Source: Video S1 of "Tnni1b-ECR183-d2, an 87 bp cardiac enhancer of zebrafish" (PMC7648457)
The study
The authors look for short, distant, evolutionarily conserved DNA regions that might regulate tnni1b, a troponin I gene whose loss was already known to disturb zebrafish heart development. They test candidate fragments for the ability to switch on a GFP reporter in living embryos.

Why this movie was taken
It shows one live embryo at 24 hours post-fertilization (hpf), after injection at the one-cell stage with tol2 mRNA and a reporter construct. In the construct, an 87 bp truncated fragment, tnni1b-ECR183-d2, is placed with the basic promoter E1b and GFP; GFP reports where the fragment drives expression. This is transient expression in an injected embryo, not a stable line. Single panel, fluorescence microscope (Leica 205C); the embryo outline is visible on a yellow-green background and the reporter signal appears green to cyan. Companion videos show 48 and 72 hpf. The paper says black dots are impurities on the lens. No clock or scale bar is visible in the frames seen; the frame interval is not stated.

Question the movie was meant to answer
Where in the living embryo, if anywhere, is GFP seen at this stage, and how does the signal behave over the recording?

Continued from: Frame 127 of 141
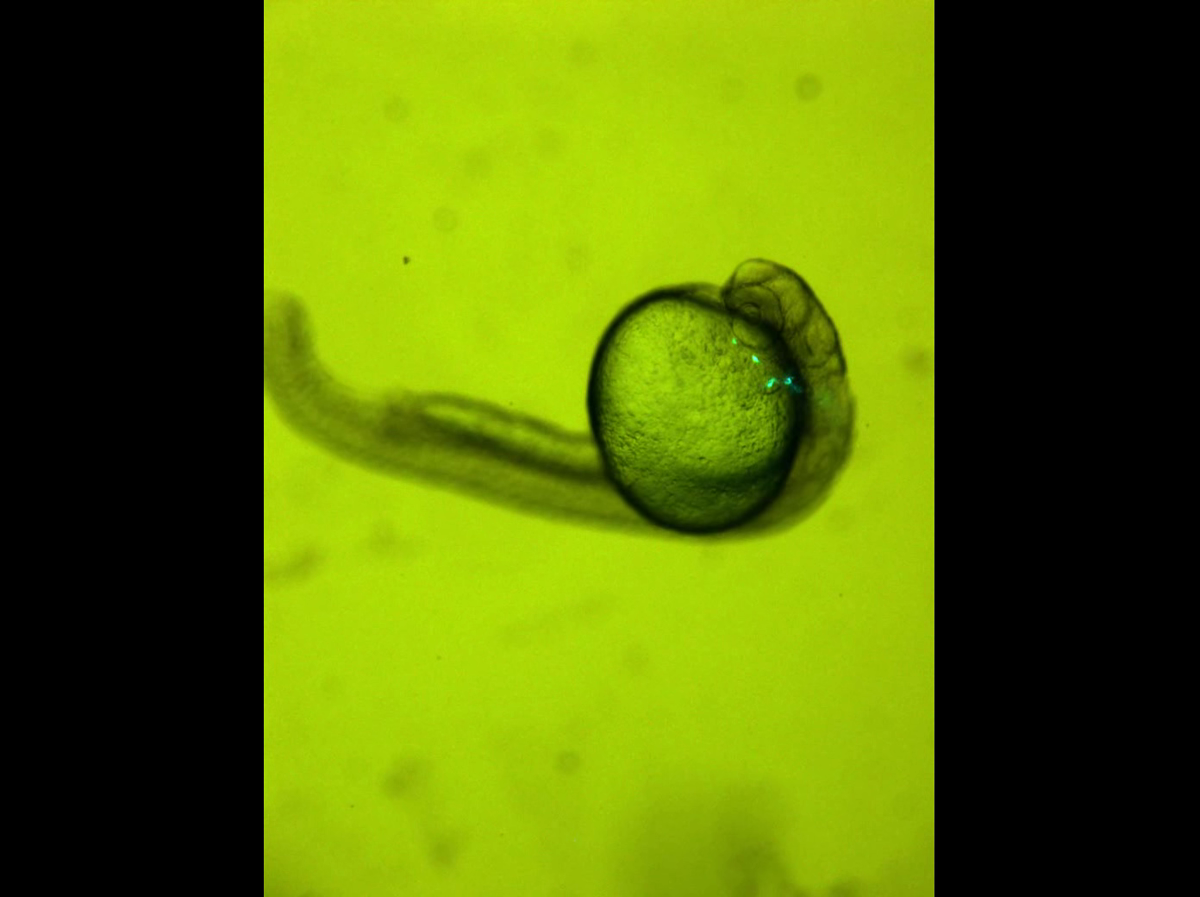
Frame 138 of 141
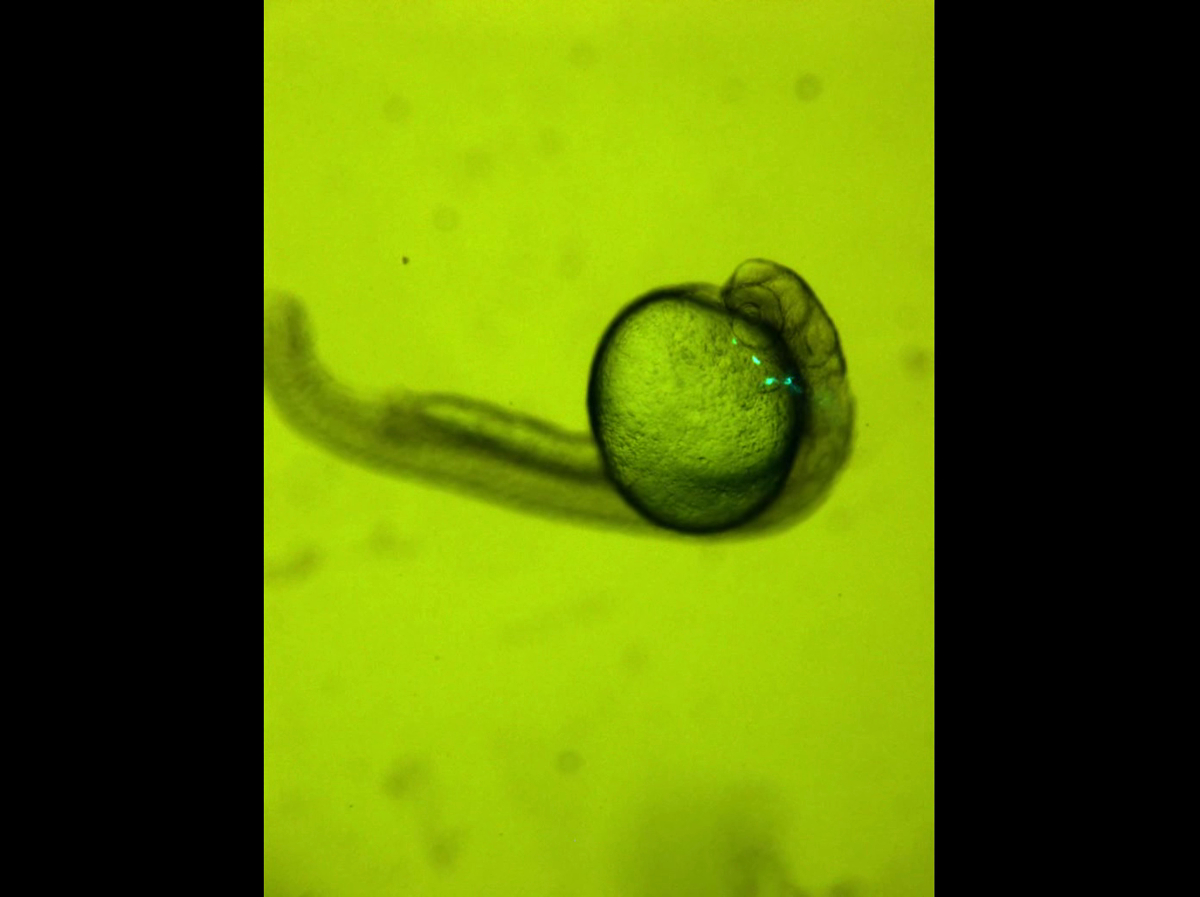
A second contraction is under way. The yolk-side cell of the brightest cluster is again drawn toward the head side and flattens until it is almost level with its neighbour at the yolk margin, and the labelled cell between it and the eye again moves toward it. The cell nearest the eye, the head and the yolk outline hold still. Cells, order, direction and shape change all match the first contraction, and matching steps lie about 93-94 frames apart (34 and 127, 39 and 133, 45 and 138).

Two matching events make a heartbeat the best explanation: in zebrafish generally, the heart tube starts beating around 24 hpf with slow, peristaltic contractions (PMC7914448). A dark, unlabelled edge beside the moving cell shifts with it, so unlabelled tissue takes part too. The moving cells are probably in the heart wall or firmly attached to it. The beat rate cannot be given in seconds, because the frame interval is unknown. Trunk and tail show no clear GFP.

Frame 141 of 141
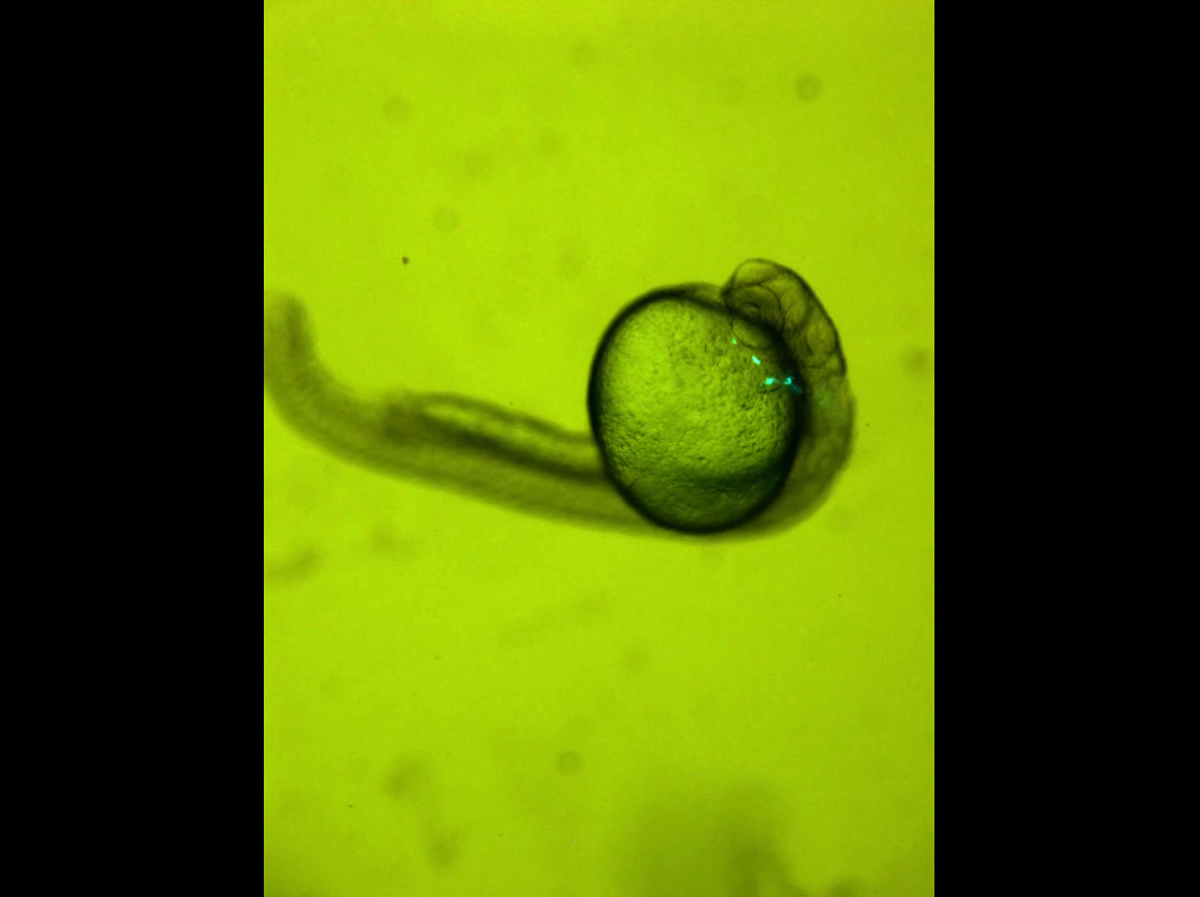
The second contraction is still unfinished when the recording stops: the yolk-side cell stays displaced and flattened beside its neighbour. The lack of recoil here means nothing, because these last frames repeat the same captured moment. At this phase of the first contraction the cell had not yet reached its greatest displacement either. Head, yolk and trunk stay still.

The movie therefore answers both "where" and, in part, "which tissue". By 24 hpf a few anterior cells have made enough GFP to be seen, while trunk and tail show none clearly, and at least two of the labelled cells move with one full and one partial contraction of local tissue. That supports the 87 bp fragment acting as an early cardiac enhancer, with mosaic inheritance probably explaining why so few cells are labelled. Cells passively attached to the tube are not excluded, so a myocardial marker and an E1b-GFP-only control are still needed.

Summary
The 87 bp fragment can activate GFP only where its DNA has been inherited and suitable transcription factors act on it or on DNA near its insertion site. In this 24 hpf embryo, GFP marks a few cells or small clusters from below the eye across the anterior yolk toward the back of the head, from frame 1 to 141. The heart tube generally forms in this region; mosaic inheritance probably explains the gaps. Trunk and tail show no clear signal. No new cells become visibly positive, as expected for a stable protein over a short recording; small brightness changes accompany movement.

Part of this row contracts. From about frame 34 the second labelled cell from the eye shifts, and from 39 the yolk-side cell of the brightest cluster is drawn toward it. Their spacing is about 18% shorter at frames 51-59, then relaxes to nearly the resting value by about 81. After a pause, the same sequence begins again at 127 and is still in progress at 141. Matching steps are about 93-94 frames apart. The head, yolk and remaining labelled cells stay nearly still, and the embryo neither twitches nor coils. Real durations are unknown because the frame interval is not stated.

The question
The movie largely answers the question. It shows where GFP is seen: in a few anterior cells over the yolk, with none clear in trunk or tail. It also shows how the signal behaves: the labelled set is constant, but two of its members move out and back in one full cycle and start a second (frames 34-81 and 127-141). A slow heartbeat is the best explanation, since in other work the tube starts beating around 24 hpf with slow, peristaltic contractions (PMC7914448).

It does not prove that the labelled cells are muscle. Pericardium, endocardium or skin attached to a beating tube would be carried along, and the cells nearest the eye and at the yolk margin barely move. In the companion 48 and 72 hpf movies, labelled tissue in the heart region also moves repeatedly, which supports a cardiac location. One mosaic embryo without an E1b-GFP control cannot establish that the fragment causes this pattern.

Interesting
First, the contraction seems to travel. The stretch nearest the eye shortens slightly first, then the next stretch, in the same order both times. This fits a wave from the venous end if that end lies on the eye side. Confidence in the order is moderate; the step is small and sampled only about every five frames. High-speed imaging with a myocardial calcium or membrane reporter would test it.

Second, a faint GFP haze persists beside the brightest cluster, beyond the yolk edge. It could be deeper labelled cells or scattered light. Its presence is moderately certain; its source is not. Confocal or light-sheet sections with a myocardial marker would separate these.

Third, the labelled cell at the yolk margin has an irregular outline with short arms and hardly moves while its neighbour is pulled. It could sit at a fixed end of the tube, or be several overlapping cells or a spread non-muscle cell outside the wall. Confidence in any choice is low. Membrane labelling and cardiac and pericardial markers would help.

